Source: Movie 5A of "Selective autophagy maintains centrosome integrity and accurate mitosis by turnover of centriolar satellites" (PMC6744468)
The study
The authors use siRNA to deplete autophagy regulators (ULK1, ATG7 or ATG5) in cultured human U2OS osteosarcoma cells and examine centrosomes, mitosis and the cells produced by division.

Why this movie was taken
It belongs to a live-imaging set following cells through and after mitosis. The label reads siULK1, so these cells received siRNA against ULK1, a kinase acting upstream in autophagy. The cells stably express histone H2B-GFP (green, marks chromatin) and mRFP-α-tubulin, but for these longer recordings only GFP and transmitted light (DIC) were acquired, to limit phototoxicity. This file shows a single panel, the green channel only; the B file of the pair is probably the DIC view. The printed clock runs from -10 to 595 min, about 5 min per frame; in the matching figure, time is counted from nuclear envelope breakdown. Which cell the clock refers to is not stated. A scale bar is drawn without a value (10 µm in the matching figure).

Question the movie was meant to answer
In a cell depleted of ULK1, how do the chromosomes behave through mitosis, and what becomes of the cell or its daughters afterwards?

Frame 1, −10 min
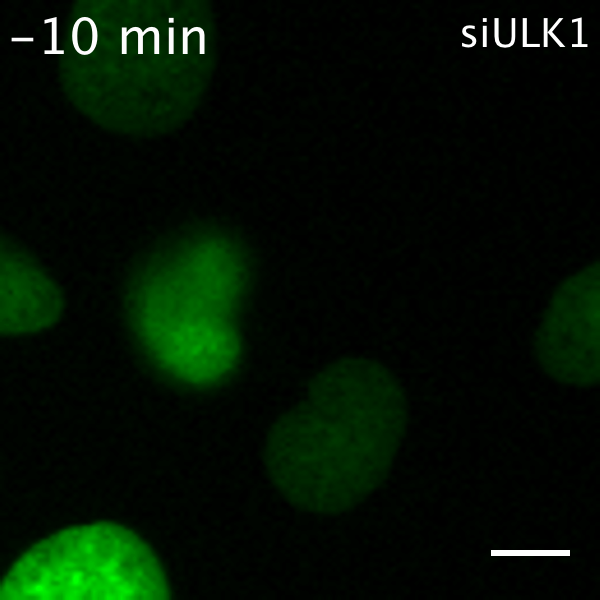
These U2OS cells carry H2B-GFP in their nucleosomes, so the signal follows the chromatin; the spindle, centrosomes and cell outline are not visible here. In a normal division, chromatin condenses, the nuclear envelope breaks down, and two centrosomes organise a bipolar spindle. The spindle assembly checkpoint holds back anaphase until the kinetochores are attached, after which each daughter rebuilds one nucleus. ULK1 helps start autophagosome formation, and siRNA should have lowered it, though the frame cannot show how far. If autophagy normally limits centrosomes or their satellite proteins, its loss could yield extra poles and faulty segregation, which chromosome behaviour would reveal only indirectly.

For now every visible nucleus is whole, with no chromosome arms or metaphase plate, so all appear to be in interphase or at most early prophase. The indented central nucleus is brighter than most neighbours and blurred, as if lying above the focal plane. It may belong to a cell beginning to round up, making it a candidate for the one the clock follows, ten minutes before envelope breakdown. The coarsely textured, brightest nucleus at the lower left is another candidate. Brightness alone cannot decide, since H2B-GFP expression probably differs between cells.

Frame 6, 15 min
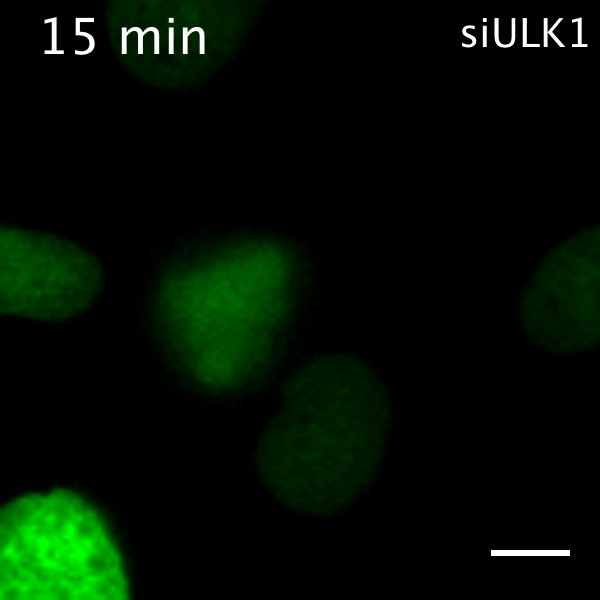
The central cell has probably entered mitosis, making it the best candidate for the cell the clock follows. Its chromatin looked granular five minutes before zero, as in prophase condensation. It then lost the nuclear indentation and spread into a blurred mass, became an uneven, crescent-like band around 5 min, and now forms a three-cornered mass. Once the envelope breaks down, chromosomes are freed from the nuclear outline and moved by spindle microtubules, so this reshaping fits prometaphase. The blur fits a rounding cell lifting its chromatin out of focus, which would also explain the dimming and hides individual chromosomes.

The three corners could mean that more than two poles are pulling on the chromosomes, as extra centrosomes might cause. A tilted, unfinished bipolar plate could look similar, and no poles are visible. No anaphase has occurred.

The neighbours drift but keep whole, smooth-edged nuclei. That includes the brightest one, so its coarse texture now looks like interphase chromatin rather than impending mitosis.

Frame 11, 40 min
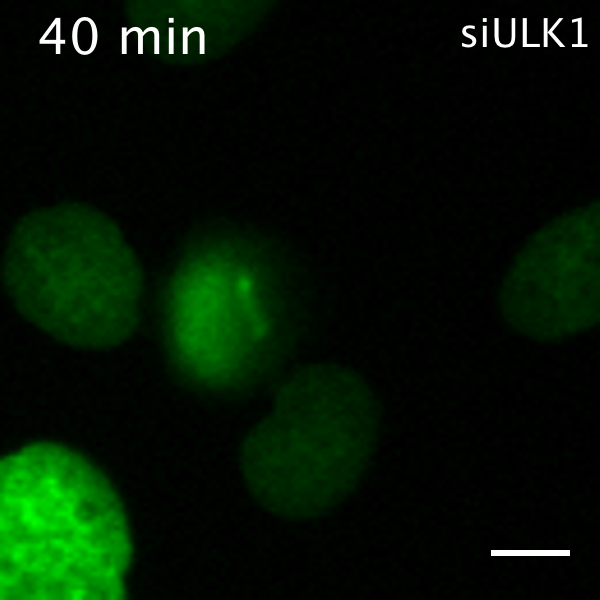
The central cell is still in mitosis 40 min after the clock's zero, and its chromatin has not settled into one compact plate. The three-cornered mass first narrowed into a band with a side arm. From 25 min a small, sharply focused clump appeared at its edge, and it now lies as a thin, beaded strip beside the broad, blurred main mass. The clump has shifted along that side, so spindle microtubules are probably still repositioning these chromosomes.

They may be chromosomes that have not congressed, or one arm of a branched plate on a multipolar spindle. A tilted bipolar plate dipping into focus could look similar. The two parts do not move steadily apart, which argues against ordinary anaphase. Unattached kinetochores would keep the checkpoint active, but 40 min alone does not show an abnormal delay.

The left neighbour has moved into view and its nucleus has become rounder and dimmer, still whole, consistent with an interphase cell changing shape.

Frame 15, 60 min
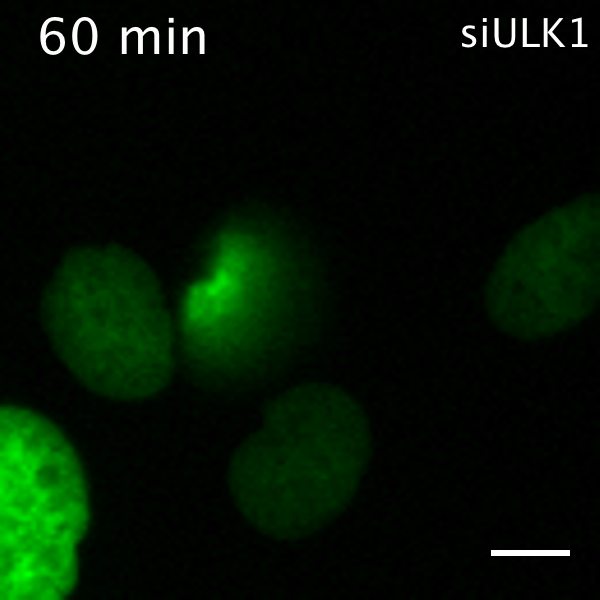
The central cell is still in mitosis an hour after the clock's zero, and its chromosomes are being rearranged rather than separated. The beaded strip was no longer distinct by 45 min, so those chromosomes either joined the main mass or left the focal plane. By 50 min a sharp chromatin edge had appeared on the opposite side, facing the left neighbour, and by 60 min it forms a notched, angular band with the rest blurred behind it. This switch of sides suggests that the spindle is rotating or tilting inside the rounded cell.

The notch, seen from 45 min on, could mark a bend between plate arms around an extra pole, though a buckled bipolar plate would look alike. No two masses are parting, so anaphase is not evident. An hour is not yet abnormal: of the study's control-siRNA cells, one began anaphase by 50 min (Movie 1A) and another, filmed for chromatin alone as here, not until about 90 min (Movie 4A). What does differ is that the second control had a single compact plate from about 15 min.

The neighbouring nuclei stay whole as they shift; the brightest shows a dark, probably nucleolar, gap, supporting interphase.

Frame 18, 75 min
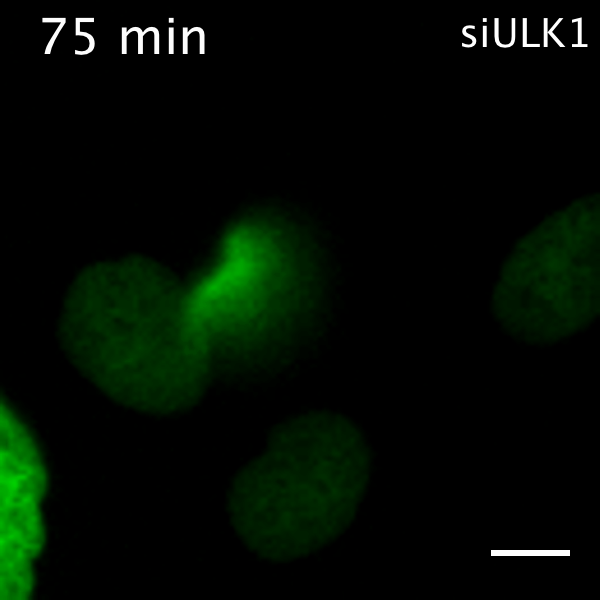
The central cell remains in mitosis 75 min after the clock's zero, with its chromosomes still held as one connected mass. The sharp, notched edge softened by 65 min, and by 75 min the chromatin forms a longer, smoother bent band with a blurred mass still beside it. The spindle has probably tilted or shifted again, changing which part of the plate lies near focus, although some chromosomes may also have moved into better alignment. The bend has outlasted these changes, which makes a truly curved or branched plate somewhat more likely, but it does not prove extra poles. With no separating masses, anaphase is still not evident, but the duration alone is not yet unusual, since the control cell of Movie 4A was also still before anaphase at this time.

The left neighbour's nucleus has shifted until its flat, in-focus edge overlaps the blurred mitotic chromatin. The interphase cell is probably spreading beneath the rounded one, supporting the earlier idea that the mitotic chromosomes lie above the focal plane. The brightest nucleus is moving out of view, still whole.

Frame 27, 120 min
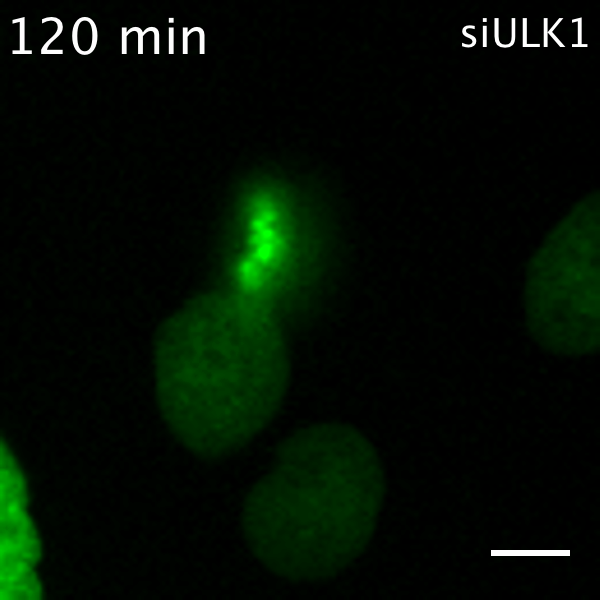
The central cell is still held before anaphase two hours after the clock's zero, its chromosomes now gathered mainly into one narrow band. It has now outlasted the control-siRNA cell filmed in the same way (Movie 4A), which began anaphase at about 90 min, so a checkpoint delay is plausible. A few unattached kinetochores could sustain it, but light stress can also slow mitosis, control cells vary, and one cell cannot tie the delay to ULK1 loss.

The bent band straightened by 80 to 90 min and turned steadily, as if the spindle were rotating. From 100 min sharp beads, probably chromosomes or small clumps, appeared along it, and by 120 min they form a thicker, kinked row while the blurred mass beside it has shrunk. The chromatin has therefore come closer to focus, and some chromosomes may have joined the plate. This straightening weakens my earlier case for a lasting bend around an extra pole, although the remaining haze could still hide another plate arm or unaligned chromosomes.

The left neighbour's whole interphase nucleus has slid along the mitotic cell and still overlaps the band's lower end.

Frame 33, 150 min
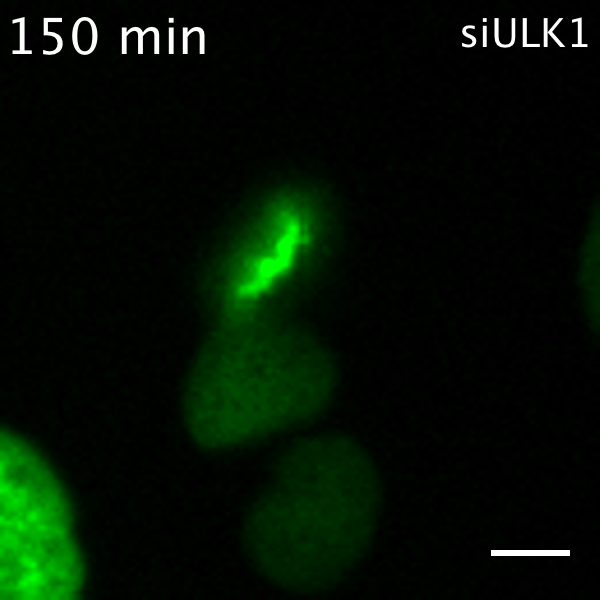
The central cell is now in a metaphase-like state: its chromosomes have drawn into a single narrow plate, yet it has not entered anaphase 150 min after the clock's zero. The beaded row of 120 min was already thinner at 125 min, and by 145 to 150 min it is a bright, nearly continuous, slightly kinked line. The one-sided haze has shrunk to a fainter halo on both sides, so the plate is probably seen closer to edge-on, with most chromosomes aligned. Its gradual, uneven turning fits continued spindle rotation.

This shape favours a spindle pulling along one main axis and further weakens the branched-plate idea. It does not exclude extra centrosomes: in other cancer cells these can cluster into two poles during a prolonged mitosis. A few poorly attached kinetochores, too small to resolve here, could still be sustaining the checkpoint.

The left neighbour's interphase nucleus has become more triangular but stays whole, probably as that cell moves and changes shape.

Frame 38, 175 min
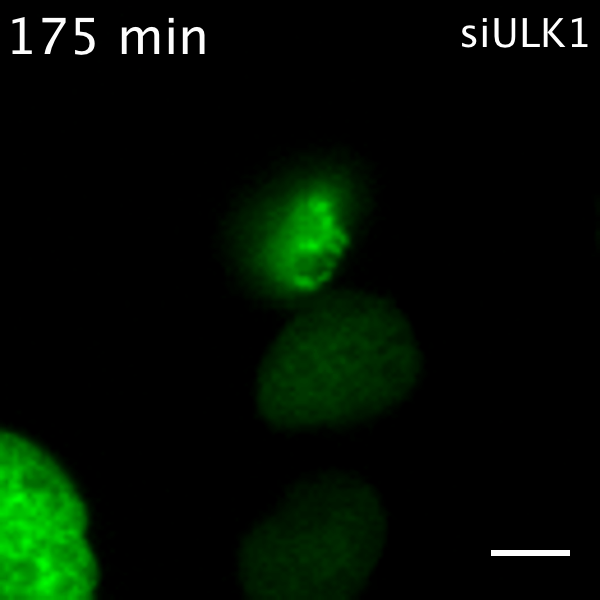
The central cell is still held before anaphase almost three hours after the clock's zero, and its chromosomes no longer present as one narrow plate. At 155 min a second, shorter arm flanked the plate's lower end. By 165 min the chromatin had become a broad, knobbly mass, and at 175 min short chromosome-like stubs project from one edge and a loop encloses a dark gap. My metaphase reading at 150 min may therefore have rested on one favourable viewing angle.

A tilting spindle could do this: a plate seen nearly along its axis can look like a ring around the spindle's microtubule core. However, the gap is off-centre, so plate arms bending around an extra pole become plausible again. Chromosomes slipping from alignment during the long arrest are a third possibility. Without tubulin these cannot be separated, but no two masses part, which argues against anaphase.

The interphase nucleus beside it has rounded and no longer overlaps the mitotic chromatin, probably as that cell moves.

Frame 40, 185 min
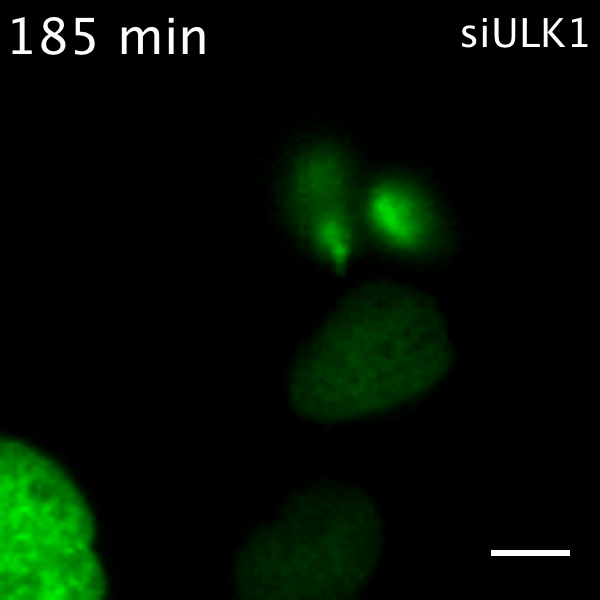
The central cell has entered anaphase about three hours after the clock's zero, ending its long arrest. At 180 min its chromatin was still one blurred mass; by 185 min it has parted into masses roughly 10 µm apart. The checkpoint has therefore probably been satisfied, or at least overcome, letting APC/C activate separase, which cuts the cohesin joining sister chromatids so that the spindle can pull them apart.

The separated groups do not match. The mass on one side is compact and bright, whereas the other is longer and dimmer, with a small sharp clump and a thin tail at the end nearest the interphase nucleus. This two-part group is probably two chromosome sets moving to separate poles: the paired transmitted-light view shows the round cell of five minutes earlier already pinched into two large lobes and one small one, with the small clump's chromatin reaching into the small lobe. Furrows form between spindle poles, so three lobes revive the extra-pole idea and make one tilted set less likely, though a large bleb holding lagging chromosomes could imitate the smallest lobe. Whether the furrows will close cannot yet be told.

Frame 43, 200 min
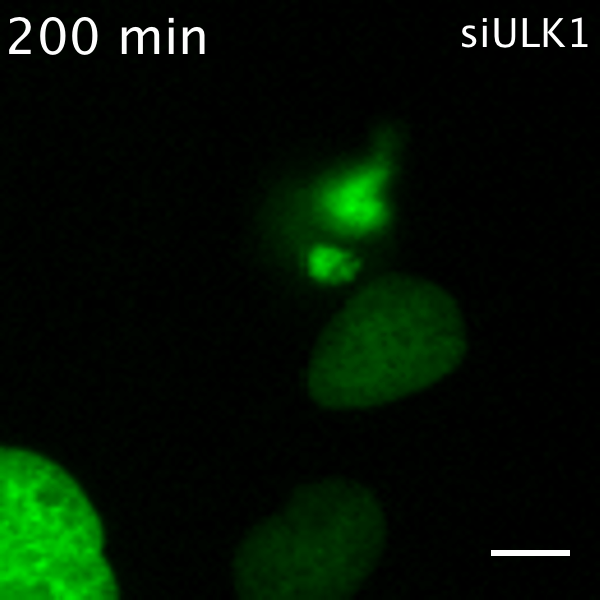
The central cell appears to have pulled its chromosomes into unequal groups, probably three, making a multipolar anaphase more likely than a tilted two-way one. The two-part group resolves by 190 min into a small, sharp clump beside the interphase nucleus and a faint haze on its far side, with the brighter mass separate from both. In the paired transmitted-light view each lies in its own lobe at 190 min, so the haze is probably a third chromosome set far above focus. Spindle pulling toward an extra pole would explain such a partition and would leave abnormal chromosome numbers.

The small clump stays compact and ridged, suggesting chromosomes still condensed rather than a rebuilt nucleus. The large mass elongates, then becomes triangular with a tapering tail, perhaps lagging or stretched chromatin. The groups no longer move steadily apart, so poleward movement has probably ended. The transmitted-light view shows the cell blebbing vigorously at 195 to 200 min, with the furrows between its lobes no longer clear, so cortical contraction is probably reshaping it and jostling the chromatin; cytokinesis looks unstable rather than complete.

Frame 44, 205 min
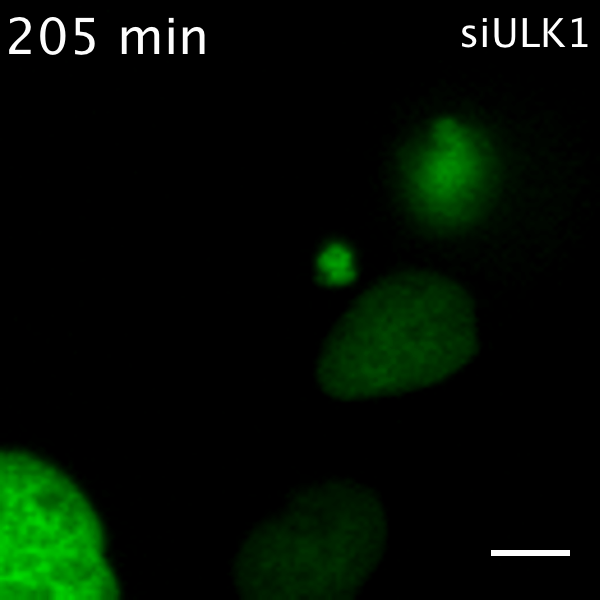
The dividing cell's chromatin groups have abruptly moved further apart: the large mass shifted about 12 µm away from the small clump in five minutes, roughly doubling their spacing to nearly 19 µm. Poleward movement had already stalled, so this is probably movement of the cell body rather than renewed chromosome pulling. The paired transmitted-light view supports that: the blebbing lobes have rounded up into one tall body that holds the large mass, leaving the small clump behind in a small fragment of cell beside the interphase nucleus. The furrow between the two larger lobes has therefore probably regressed, unless one lobe now lies above the other.

The large mass blurs into a rounded glow with one sharper knob, as expected for chromatin lifted above focus in a round body, while the clump stays sharp and nearly fixed. The clump has become rounder and lumpy, about 5 µm across, far smaller than a normal daughter nucleus, supporting unequal partition. The haze I took as a possible third set has gone from its former place; a very faint glow now lies beyond the large mass, consistent with that set being carried into the same round body.

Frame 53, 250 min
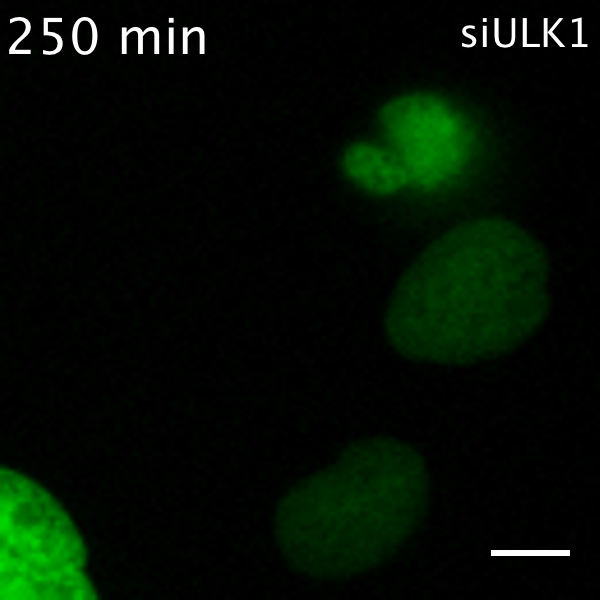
The dividing cell's progeny are leaving mitosis: both visible chromatin groups are swelling and losing their compact, knobbly form, consistent with decondensation and nuclear envelope re-formation. The small clump has grown from about 5 µm to a dimmer, finely mottled body 7–8 µm long, so it now looks like a small rebuilt nucleus. The larger group has become smoother and rounder, though it remains partly out of focus.

The two groups have also come back together. They stayed roughly 15 to 19 µm apart until 220 min, closed to about half that by 225 min, and from 230–235 min touch or overlap as a notched, two-lobed shape. In the paired transmitted-light view the small fragment slides in at 220 to 225 min and comes under one outline with the flattening part that holds the large group, so their separation was probably not completed and they may now share a cytoplasm.

A faint glow beside the large group can be followed from 205 to 245 min, circling it. From 215 min the transmitted-light view shows the round body pinched in two, with a tall, still rounded lobe where this glow lies. A third chromatin set above focus in that lobe is now the likely explanation. The interphase neighbours move but stay whole.

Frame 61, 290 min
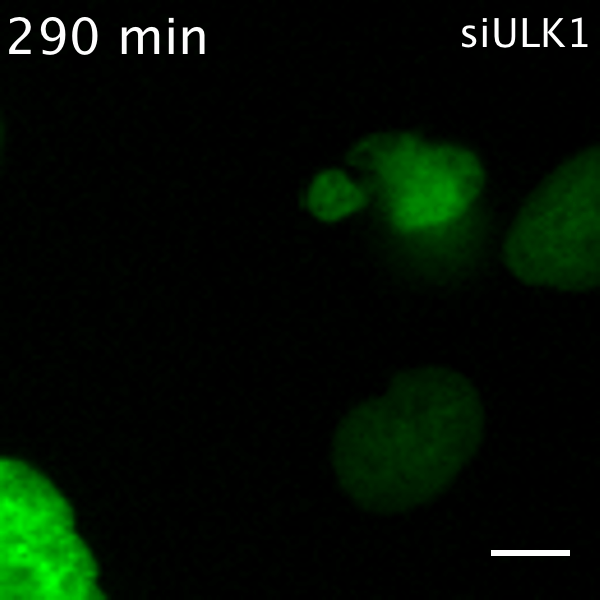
The dividing cell has left mitosis with at least two unequal, misshapen nuclei. The small one is still joined to the larger by a bead of chromatin at 260 min, then parts from it by 265 min and stays separate, keeping a short beak that points across the gap. The contact therefore did not become fusion into one nucleus, but the bead and beak suggest that a thin strand may have linked the two. The paired transmitted-light view shows both under one flattening outline, which favours a shared cytoplasm.

The larger nucleus comes into better focus, probably as its cell flattens, and is clearly lobed: a dim, loop-like lobe faces the small nucleus and another bulges on the opposite side. Envelope re-forming around scattered chromosomes could produce such lobes, as often follows multipolar or faulty segregation elsewhere. The small nucleus stays about 7–8 µm across, so its swelling has paused.

A blurred glow on the larger nucleus's far side, clearest at 265 and 285–290 min, lies where the transmitted-light view shows a round, unspread lobe about 13 µm wide, so it is probably a third chromatin mass above focus. It also overlaps the large nucleus and may brighten part of it. The neighbours stay in interphase as they move.

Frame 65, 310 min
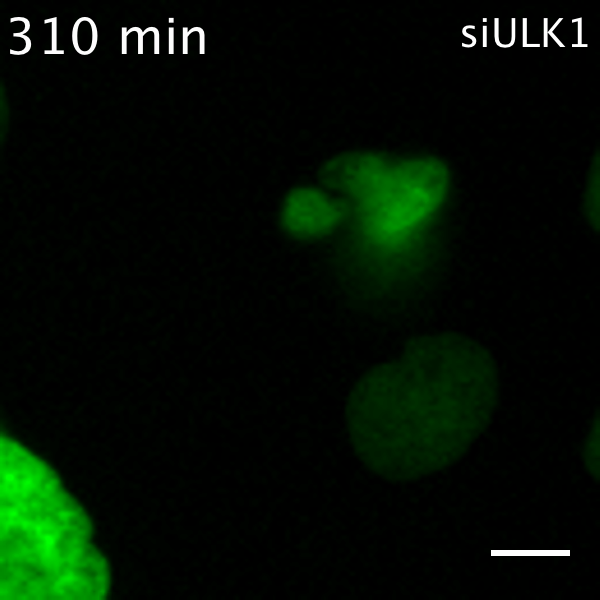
The post-mitotic cell now carries its unequal nuclei along together. Both nuclei shift about 4 µm in the same direction while neighbouring interphase nuclei move other ways, so this is not stage drift. Travelling as a pair fits a shared cytoplasm, and the paired transmitted-light view shows both inside one flattened, spindle-shaped outline with no edge between them.

The small nucleus stretches toward the larger one by 295–300 min, then rounds up but keeps a short beak. Cytoskeletal pulling could draw it out, or a thin chromatin strand may tether it to the large nucleus, although no continuous bridge is resolved.

The larger nucleus keeps its lobes and becomes more heart-shaped, with a notch between them, so its irregular form is lasting rather than a passing stage of envelope re-formation. The haze on its far side travels with it and sits in a tall, rounded lobe that has not yet flattened at 310 min, so a third chromatin mass above focus remains the likeliest reading.

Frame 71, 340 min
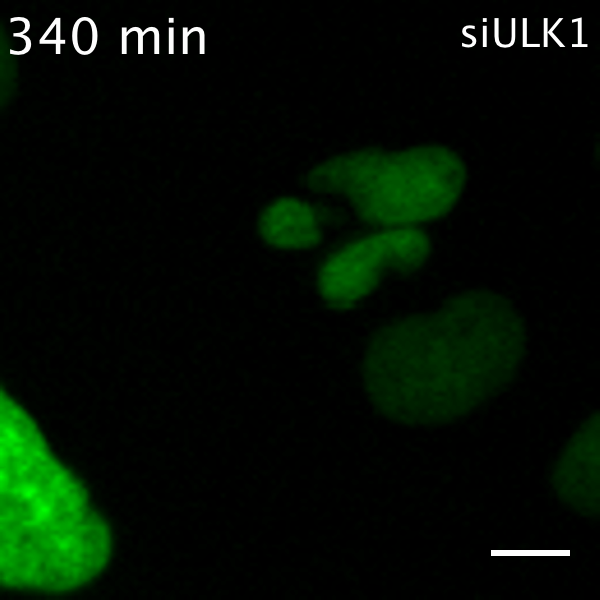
The cell's mitosis has left at least three unequal nuclei, which supports the three-way chromosome partition suspected since 190 min. The haze beside the large nucleus sharpens from 315 min and by 335–340 min is a separate, bean-shaped nucleus about 16 µm long, with a thin dark gap between them. In the paired transmitted-light view the tall rounded lobe flattens over the same minutes and this nucleus appears inside it, so it has been lowered into focus by spreading rather than budded off now.

Three chromatin sets fit a multipolar anaphase, perhaps from extra centrosomes, but the poles remain unseen. The lobe with the bean-shaped nucleus lies against the flatter part that holds the other two. Cytokinesis there may be incomplete, which would leave one cell with three nuclei, or it may have made two daughters pressed together, one of them with two nuclei. In other cancer cells, 40–67% of multipolar segregations were followed by failed cytokinesis (PMC2719800).

The small nucleus stays about 8 µm across and rounds up. A very faint patch between it and the large nucleus could be a chromatin strand or a micronucleus.

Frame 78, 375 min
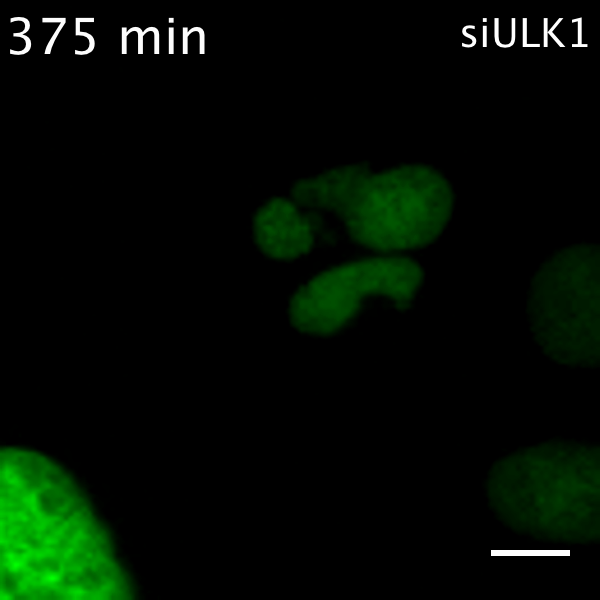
The cell, or its closely packed daughters, has settled into interphase with three unequal nuclei, which now mainly change shape. All three keep separate main bodies and diffuse chromatin 190 min after anaphase began, so the abnormal partition is lasting. With all three in focus, the small, large and bean-shaped nuclei hold about 15, 49 and 36% of the H2B-GFP signal, a direct sign of unequal chromatin shares.

The bean-shaped nucleus lengthens and bends into an arch, with a short, narrow hook clearest from 370 min. Cytoskeletal forces are probably stretching it as the cell spreads, though further flattening into focus could contribute. The large nucleus keeps a rounded body and a thinner, dimmer lobe, which now reaches the edge of the small nucleus. The faint patch between them persists, so it is probably real chromatin, either a strand or a micronucleus.

The large interphase neighbour moves away by nearly 20 µm while the three nuclei stay clustered, so that cell is not crowding them. The paired transmitted-light view encloses all three within one smooth outer outline, but a thin line runs along the bean-shaped nucleus on the side facing the other two. It could be a boundary between daughters or only the rim of that nucleus, so one cell or two remains open.

